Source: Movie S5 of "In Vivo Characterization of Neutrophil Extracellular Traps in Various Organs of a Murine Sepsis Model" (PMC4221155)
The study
The authors inject mice with LPS to cause a sepsis-like state and use intravital multiphoton microscopy to look for neutrophil extracellular traps (NETs: released DNA with histones and granule proteins) in several organs, and at how NETs relate to leukocytes, platelets and vessel walls.

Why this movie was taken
It is part of the description of NETs inside blood vessels. It shows a postcapillary venule of the exteriorized cecum in a living, anaesthetised EGFP-transgenic (CAG-EGFP) mouse, about 24 h after LPS (20 mg/kg, intraperitoneal). Green is EGFP in host cells; in the paper's ex vivo images, large round green cells are leukocytes and smaller green bodies are platelets. Red is the NET label, injected intravenously: SYTOX Orange (DNA), or Alexa Fluor 594 anti-histone or anti-neutrophil elastase antibody; which one is not stated for this movie. SYTOX Orange can also stain nuclei of non-viable cells. Single merged panel. The printed clock reads 5.588 s in the first frame and 35.052 s in the last; the frame interval is not stated, and many frames are repeats. The field differs between the first and last frames; the reason is not stated. Scale bar 10 µm.

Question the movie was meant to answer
Where is the red-labelled material relative to the leukocytes and vessel wall, and do its shape and position change over time?

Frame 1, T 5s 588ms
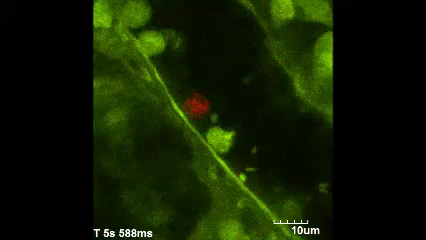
This is a postcapillary venule of the cecum, where slow flow and responsive endothelium normally let leukocytes roll, adhere and leave the blood. After LPS, endothelial adhesion molecules and activated platelets are known from other work to hold neutrophils at the wall, and some neutrophils release DNA with histones and elastase as NETs. These can trap microbes, but also injure endothelium and promote clotting. The movie asks whether labelled material stays with the wall and leukocytes, and whether it deforms or moves.

About a day into endotoxaemia, the venule has leukocytes at its wall. The EGFP-bright endothelial border bounds a dark lumen roughly 30 µm wide; EGFP-positive leukocytes rest against it, one with a pointed projection into the lumen that suggests an activated or flow-deformed cell. Smaller bodies, probably platelets, lie along the wall and in the lumen. Between two leukocytes, the NET label marks a compact, cell-sized body about 7–8 µm across, inside the lumen and very near the endothelium, with little EGFP of its own. It could be NET material still gathered around a spent neutrophil that has lost its cytosol, but if the label is SYTOX, a dead cell's nucleus would fit too. One optical section cannot prove attachment.

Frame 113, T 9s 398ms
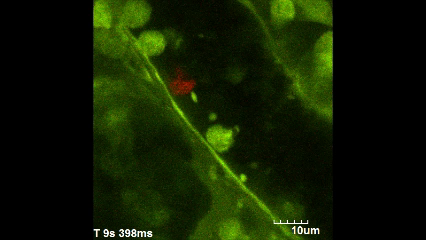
The labelled body is not fixed in place: it moves along the endothelium by about one cell diameter, roughly 8 µm in 3.8 s, toward the neighbouring adherent leukocyte, while both leukocytes hold their positions. It barely moves at first, shifts fastest between about 6.4 and 7.4 s, then creeps. Such stop-and-go travel near the wall suggests weak, intermittent contacts that give way under flow, although slow near-wall drift without any bond would also fit. Smaller EGFP-positive bodies, probably platelets, come and go across the lumen, so blood is still passing.

As it moves, the body changes from nearly round to a dense base with a fainter extension pointing along its path. That favours soft, deformable material, such as loosened chromatin, over a rigid condensed nucleus, but rotation through the optical section could look similar. A platelet-like body lies beside it only at the end, so lasting binding is not shown.

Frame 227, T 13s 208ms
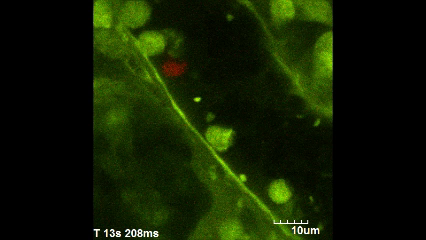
The labelled body keeps travelling along the endothelium, about 5 µm further toward the adherent leukocyte, creeping at first and covering more than a third of that distance in the last 0.8 s. This second slow-then-fast spell makes intermittent, yielding contacts more plausible, though near-wall drift still fits. A newly arriving leukocyte travels in the same direction, suggesting that flow drives both.

A platelet-like body now stays with the labelled body instead of passing it. It touches the trailing edge at about 9.7 s, works round the luminal side in steps of 1–2 µm, reaches the leading extension by about 11 s, then keeps one place at its tip until about 13 s while the labelled body carries on. Other platelet-like bodies pass far faster. It is probably one platelet, although it dims on the way. NET DNA and histones are known to bind platelets, so adhesion fits, but a shared slow path near the wall is not excluded.

By the end the body has lost its leading extension and is a flatter oval. Recoil of soft NET material would do this, but so would rotation or a changed section.

The new leukocyte slows from roughly 12 to under 1 µm/s by 13 s. It stays 2–4 µm from the wall in this plane, so any capture would be out of view.

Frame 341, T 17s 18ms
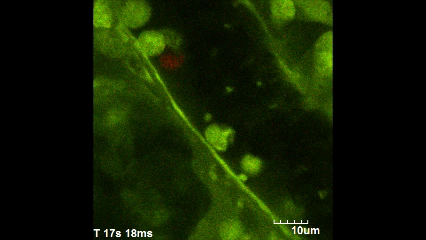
The labelled body is now slowing against the adherent leukocyte: it creeps only about 2.5 µm in 3.8 s, mostly in the first 1.3 s, and ends almost touching that leukocyte and its fainter neighbour. Flow has not failed, because the newly arrived leukocyte speeds up from under 1 to about 6 µm/s in the same direction. Local obstruction or adhesion therefore probably holds the body back; NET histones and DNA are sticky, but binding is not shown. The body stays a compact oval without strands, and its late dimming could mean it is partly leaving the optical section.

The moving leukocyte's earlier slowing was a pause, not arrest. Its changing notch and brief projection suggest rolling on bonds that form and break, although it stays about 3 µm from the wall in this plane, so tumbling or shape change also fits. Two platelet-like bodies, one on the endothelium and one beside the middle adherent leukocyte, hold their places, suggesting adhesion while others pass.

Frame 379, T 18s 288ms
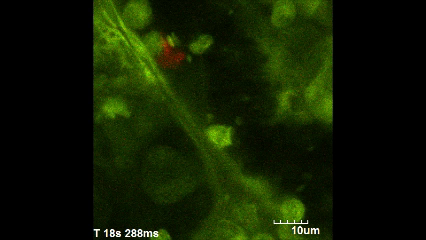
The labelled body is now effectively held beside the adherent leukocyte, shifting less than 1 µm in 1.3 s while flow continues past it. The optical section is also moving through the vessel: the endothelial line blurs and new tissue cells appear. In this new depth the body is brighter and irregular, with an arm reaching between the leukocyte and small EGFP-positive bodies, probably platelets. The earlier oval was thus probably only one slice through it, and its "fainter neighbour" may have been these small bodies out of focus. One at the arm and one at the body's edge keep their places for at least 0.5 s, suggesting a NET–leukocyte–platelet aggregate, though contact alone does not prove binding.

The travelling leukocyte apparently rounds the middle adherent leukocyte and accelerates from about 9 to 60 µm/s, if the faint intermediate cell is the same one. It has probably lost any remaining bonds and been swept into faster flow, while the middle leukocyte stays put, consistent with firm adhesion.

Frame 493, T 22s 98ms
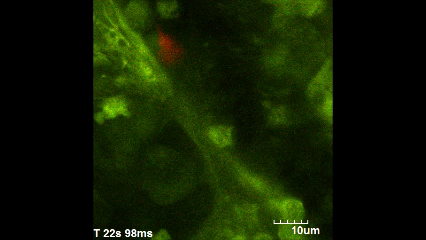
The labelled body stays held beside the adherent leukocyte, creeping only about 1 µm in 3 s while platelet-like bodies keep passing, then yields by about 1 µm downstream in the last 0.8 s. Meanwhile its irregular outline becomes a wedge, with its narrow end along the leukocyte's luminal side. Flow pulling soft NET material around a point of attachment would do this, but the section is still changing depth, as the dimming leukocytes show, so a new slice through the body could look the same. No long strand appears.

The platelet-like body at its arm stays until about 19.6 s and is gone by 19.8 s, about 2 s after it was first seen. That is much longer than a passing platelet, but too short for a stable aggregate.

The leukocyte passing the body was not simply swept away: it drops from roughly 30 to 5 µm/s within half a second, a few micrometres luminal to the uppermost adherent leukocyte, then creeps at about 1 µm/s from 20 s. Leukocyte–leukocyte capture is possible, but a gap of about 2 µm separates the two in this plane, so slow local flow or contact out of section also fits. On the opposite wall, a granular EGFP-positive cell comes and goes at one place as the focus changes, so it is resident there rather than arriving in the blood.

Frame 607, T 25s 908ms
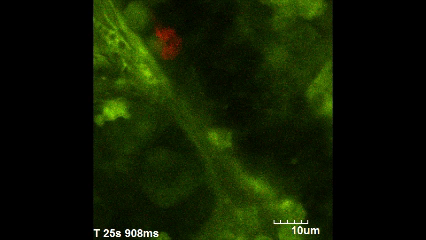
The labelled body remains loosely held at the leukocyte-lined wall, creeping about 2.5 µm downstream in 3.8 s while small EGFP-positive bodies, probably platelets, pass through the lumen. Such slow travel beside moving blood fits adhesion or obstruction that yields gradually, though sheltered near-wall flow could contribute.

For most of the interval the body keeps its wedge shape. In the final 0.8 s it appears brighter, granular and lobed around a dark cleft, with a faint tip extending toward the uppermost leukocyte. Patchy, loosened chromatin would look like this, but so would a dead neutrophil's lobed nucleus, which keeps that alternative open. The adherent leukocytes brighten and fade without leaving their places, so the changing depth of section could also reveal this new outline. The granular cell on the opposite wall flickers in and out at its own place in the same way.

The leukocyte slowed downstream lingers until about 23.1 s, then starts to move on, crosses the edge of the imaged field and is gone by 23.9 s. It had been slowed for over 4 s, so its hold was real or the flow there was slow, but it was not permanent.

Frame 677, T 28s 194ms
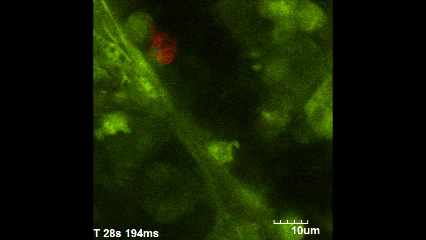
The labelled body keeps yielding slowly downstream, and its leading end now meets the edge of the uppermost leukocyte. Measured against the tissue, it creeps about 2.5–3 µm in 2.3 s, fairly evenly. The whole field shifts about 4 µm the other way, mostly in the last 0.8 s, and this hides part of the advance. The shift runs steadily in one direction, so a re-centred view or slow gut movement fits better than breathing, which would rock back and forth. Small EGFP-positive bodies pass much faster, so weak adhesion or obstruction by leukocytes still probably slows the labelled body.

The dark cleft and granular texture last for about 1.8 s, so they are probably real internal structure; then the body looks like two abutting lobes, the trailing one brighter. No strand is drawn out. That compactness fits condensed NET material or a dead neutrophil's lobed nucleus equally well.

The wall leukocytes keep their places, including a round upstream one whose flickering brightness reflects focus. A hook appears on the middle leukocyte only at the end: a platelet or a protrusion, too brief to tell.

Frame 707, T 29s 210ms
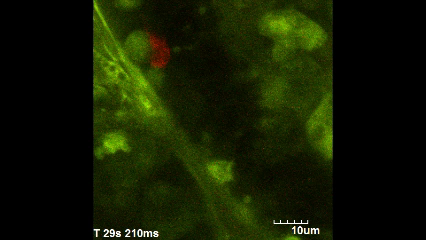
The labelled body slips forward along the luminal side of the leukocyte it had just met, instead of stopping at it. Measured against the tissue, it advances about 4.5 µm downstream in 1 s, roughly three to four times its recent speed. The tissue drifts about 5 µm the other way, so the body looks almost still. The leukocyte stays in place, consistent with firm adhesion, while the body's hold on the wall cells yields under flow.

As it slides, the two lobes merge into a crescent against the leukocyte, with a faint tapered leading tip. Soft NET material pressed around a cell would do this, but rotation of a dead nucleus or a changed section could look similar.

A faint EGFP-positive cell is uncovered behind it near the wall. It lies within about 1 µm of where the leukocyte beside the body's first long pause sat, so it is probably that same cell seen at another depth, still adherent after the body has left it. Platelet-like bodies touch the labelled body's edge only briefly, and the middle leukocyte's hook is gone, so a passing platelet or a focus change is likelier than a stable protrusion.

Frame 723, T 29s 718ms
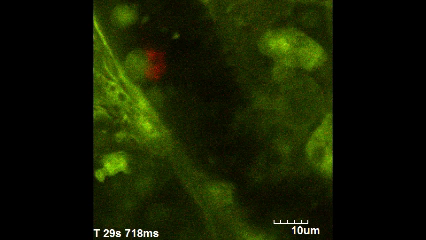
The labelled body takes another short step along its leukocyte and then holds, so its stop-and-go travel continues on a finer scale. Measured against the tissue, it advances about 2 µm downstream in the first quarter second, clearing the faint cell behind it, then shows almost no net movement in the next. Small EGFP-positive bodies, probably platelets, keep changing place in the lumen, so flow has not stopped. Brief adhesion to the leukocyte, or a tight fit against it, could explain the pause.

During the pause, the body becomes dimmer and shorter, with its leading tip reduced to a faint haze. Soft material recoiling could do this, but the middle leukocyte blurs at the same time, so a depth change is likelier.

The whole field shifts about 6 µm, carrying the tissue upstream faster than before but in the same straight line and without swinging back. That looks more like re-centring of the view than breathing. The wall leukocytes and the faint cell travel with the tissue, supporting their attachment, while the labelled body alone shifts relative to the wall.

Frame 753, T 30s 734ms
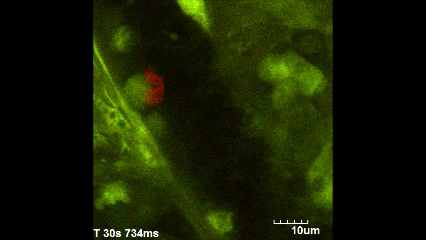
The labelled body is now held against its leukocyte for about a second: the two move together, with less than about 1 µm of net slip, as the continuing one-way shift of the field carries the tissue 7–9 µm upstream. Small EGFP-positive bodies keep changing position in the lumen, so flow continues and the pause lengthens rather than giving way to another step. Sticky DNA or histones binding the leukocyte would explain this, as would a snug mechanical fit.

The body brightens, regains its leading tip, then settles into a crescent about 11 µm long around the leukocyte's luminal side, with small dark gaps. The tip's return supports the earlier view that its loss was mainly a depth change. Moulding to a neighbour favours soft chromatin, but a curved dead nucleus could still look similar.

A bright, tapered cell comes into view on the opposite wall as the field shifts. It moves with the tissue, so it was already there, probably an adherent leukocyte or a wall cell, rather than arriving in the blood.

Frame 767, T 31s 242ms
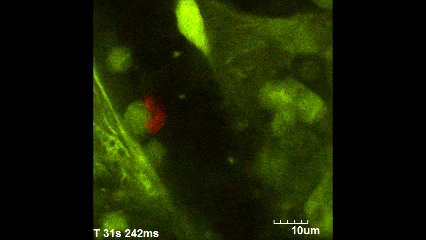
The labelled body remains held against its leukocyte, extending the pause to about 1.5 s. Both move with the wall while the field shifts another 8 µm, and the body's slip against the leukocyte is no more than about 0.5 µm. Small EGFP-positive bodies, probably platelets, keep changing position in the lumen, so the hold persists under flow. That favours adhesion or a close mechanical fit over chance slowing, but cannot tell them apart.

The body stays a crescent about 11 µm long, with a thin leading arm and a thicker trailing lobe. Its gaps shift slightly, but no strand is pulled free, so compact NET material and a lobed dead nucleus both remain possible.

A rounder leukocyte further downstream appears to gain about 1 µm on the wall in the last quarter second. The field is moving fast enough during each scan to stretch the spacing between cells by about that much, so the gain need not be real rolling.

The bright cell on the opposite wall keeps its place as more of its spindle shape is revealed, suggesting a wall cell or a spread, adherent leukocyte.

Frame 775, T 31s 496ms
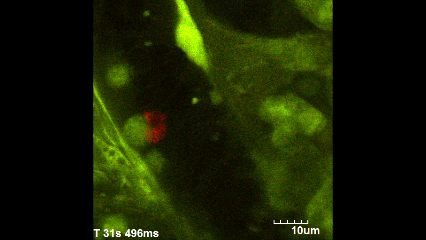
The labelled body remains held by its leukocyte, so the pause now lasts about 1.75 s. Both are carried about 4 µm upstream with nearby tissue, with no more than about 0.5 µm of slip between them, while small EGFP-positive bodies change position in the lumen. Adhesion or a close fit therefore still withstands flow.

The body changes from a crescent to a broader, ring-like form: a labelled rim now closes around a dimmer centre on the luminal side. Soft NET material could fold this way, or coat a spent cell, but mouse neutrophils are known to have ring-shaped nuclei, so a dead cell's nucleus fits at least as well. A slightly different section could also reveal it. Its shortening, to about 9.5–10 µm, is partly due to uneven movement of the field during the scan.

The rounder downstream leukocyte now falls back slightly toward its earlier spacing, which supports its apparent gain having been a scan effect. The opposite-wall cell proves tapered at both ends, favouring an elongated wall cell over a leukocyte, though a spread leukocyte remains possible.

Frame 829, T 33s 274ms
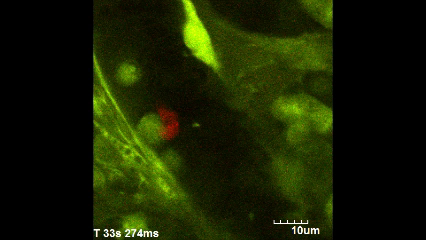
The labelled body stays held by its leukocyte, and the pause now lasts about 3.5 s. For the first second the tissue barely moves, and neither shifts while small EGFP-positive bodies, probably platelets, pass. The hold is therefore not an illusion of tissue motion. The field then shifts about 4–5 µm, now at right angles to its earlier direction and mostly across the vessel, and the two travel together with no more than about 0.5 µm of slip. Two straight shifts separated by a stop suggest that the view was re-centred, rather than moved by breathing.

The ring-like rim does not last: the body soon returns to a patchy crescent with a faint leading tip that comes and goes. The ring was more likely one slice through it than lasting folding, so it counts little for either chromatin or a nucleus.

The round downstream leukocyte also keeps its place, about 3 µm from the visible wall, so it is probably anchored outside this section. One platelet-like body touches it but is gone within half a second, and others pass the opposite-wall cell, so lasting platelet capture is not shown.

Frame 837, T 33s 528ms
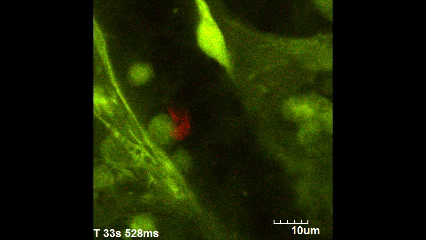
The labelled body stays held by its leukocyte, so the pause now lasts nearly 4 s. Tissue motion carries the near wall and both cells about 3 µm together, with slip of no more than about 0.5 µm. Small EGFP-positive bodies, probably platelets, disappear from beside the labelled body and the opposite-wall cell while others appear elsewhere in the lumen. Flow therefore continues, and these contacts were passing ones.

The body dims and opens into two arms around a dark cleft at its downstream end: one follows the leukocyte's surface and the other lies on the luminal side. Loosened chromatin parting under drag could do this, but so could separate lobes of a dead neutrophil's nucleus. Because neither arm lengthens clearly and the change takes a single step, a slightly different section through a patchy body is likelier than real unfolding.

The round downstream leukocyte also travels with the wall, which further supports its being anchored outside this section.

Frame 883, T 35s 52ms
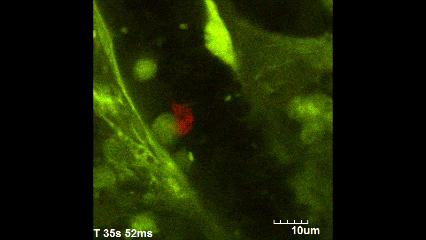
The labelled body's hold yields again: after staying nearly in place until about 34.0 s, it slips roughly 1 µm downstream along its leukocyte over the last second, while that leukocyte keeps its place at the wall. Adhesion that gives way under flow, or a close fit slowly released, would explain this. The round downstream leukocyte inches about 0.6 µm in the same direction. The field is now almost still, so this is probably real: a small rise in flow may have moved both, and that cell's anchorage also yields a little.

The fork closes by about 34.0 s, leaving a patchy crescent with a short tip, which supports a section effect over unfolding. Platelet-like bodies become more frequent in the lumen; one touches the faint upstream cell only at the end, so capture is not shown.

Overall, the labelled material is intravascular, moves haltingly along wall leukocytes and changes outline, but without long strands a NET and a dead neutrophil's nucleus remain unresolved.

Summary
In a cecal postcapillary venule about 24 h after LPS, EGFP-positive leukocytes hold their places at the wall, consistent with adhesion to activated endothelium, while smaller bodies, probably platelets, pass in the lumen. Among them travels one compact NET-labelled body with little EGFP of its own. It begins between two wall leukocytes (5.6 s) and advances in spurts to the downstream one (about 13–17 s), carrying a platelet-like body with it for about 3 s (9.7–13.0 s). It stays beside that leukocyte until about 21.3 s, then creeps onward, reaching the next leukocyte by about 28 s and sliding along it (29.2 s). There it holds for about 4.5 s before slipping roughly 1 µm (34.0–35.1 s). Its total advance along the wall is roughly 30–33 µm. Sticky DNA and histones would explain these yielding holds, as would mechanical obstruction or slow near-wall flow. The field shifted about 34 µm in one straight line (about 26–31.5 s), then about 9 µm at right angles (33.0–34.0 s), without returning. That suggests the view was re-centred rather than moved by breathing. Changing depth also altered which cells were visible.

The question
The movie answers this partly. The labelled material is inside the vessel, close to the endothelium at 5.6 s, then beside wall leukocytes and on their luminal side (18.3, 29.2, 31.2 and 35.1 s). Its position changes clearly: it leaves one leukocyte and reaches the next, beyond what the field shift explains, because the leukocytes move with the wall. Its outline also changes, from round (5.6 s) to irregular with an arm (18.3 s) to a crescent (29.2–35.1 s). True deformation is uncertain, since rotation and changing depth could do the same. Binding is not proved, no long strand appears, and a dead neutrophil's nucleus remains possible if the label was SYTOX.

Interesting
1. The body pauses at two successive wall leukocytes, which may act as temporary holding sites that spread NET material along a venule. The pauses are clear; adhesion is only moderately likely. Fast volume imaging with DNase I, Mac-1 blockade and size-matched inert beads would separate sticking from obstruction.

2. The body is compact and poor in EGFP, although many host cells express it. This suggests a neutrophil that lost its cytosol, either chromatin not yet drawn into strands or a dead nucleus. Confidence is moderate for cytosol loss and low for NET identity; weak transgene expression could also explain it. Co-labelling DNA, citrullinated histone and elastase, with a membrane marker and PAD4-deficient mice, would help.

3. Platelet-like bodies stay with the labelled body for seconds: one works round it from its trailing edge to its leading tip and rides there (9.7–13.0 s), and one sits at its arm (17.5–19.6 s). Others pass far faster. Reversible platelet binding to extracellular DNA or histones is plausible; confidence is moderate for association and low for binding. A platelet marker, with heparin or DNase I to release the contact, would test it.

4. A passing leukocyte slows from about 65 to 5 µm/s within half a second near the uppermost wall leukocyte (18.3–18.8 s), then lingers for over 4 s before leaving the field (23.4–23.9 s). Brief leukocyte–leukocyte capture is possible, but confidence is low because the two are about 2 µm apart in this plane, slow local flow fits and depth changed. Tracking in three dimensions with L-selectin or PSGL-1 blockade would test it.

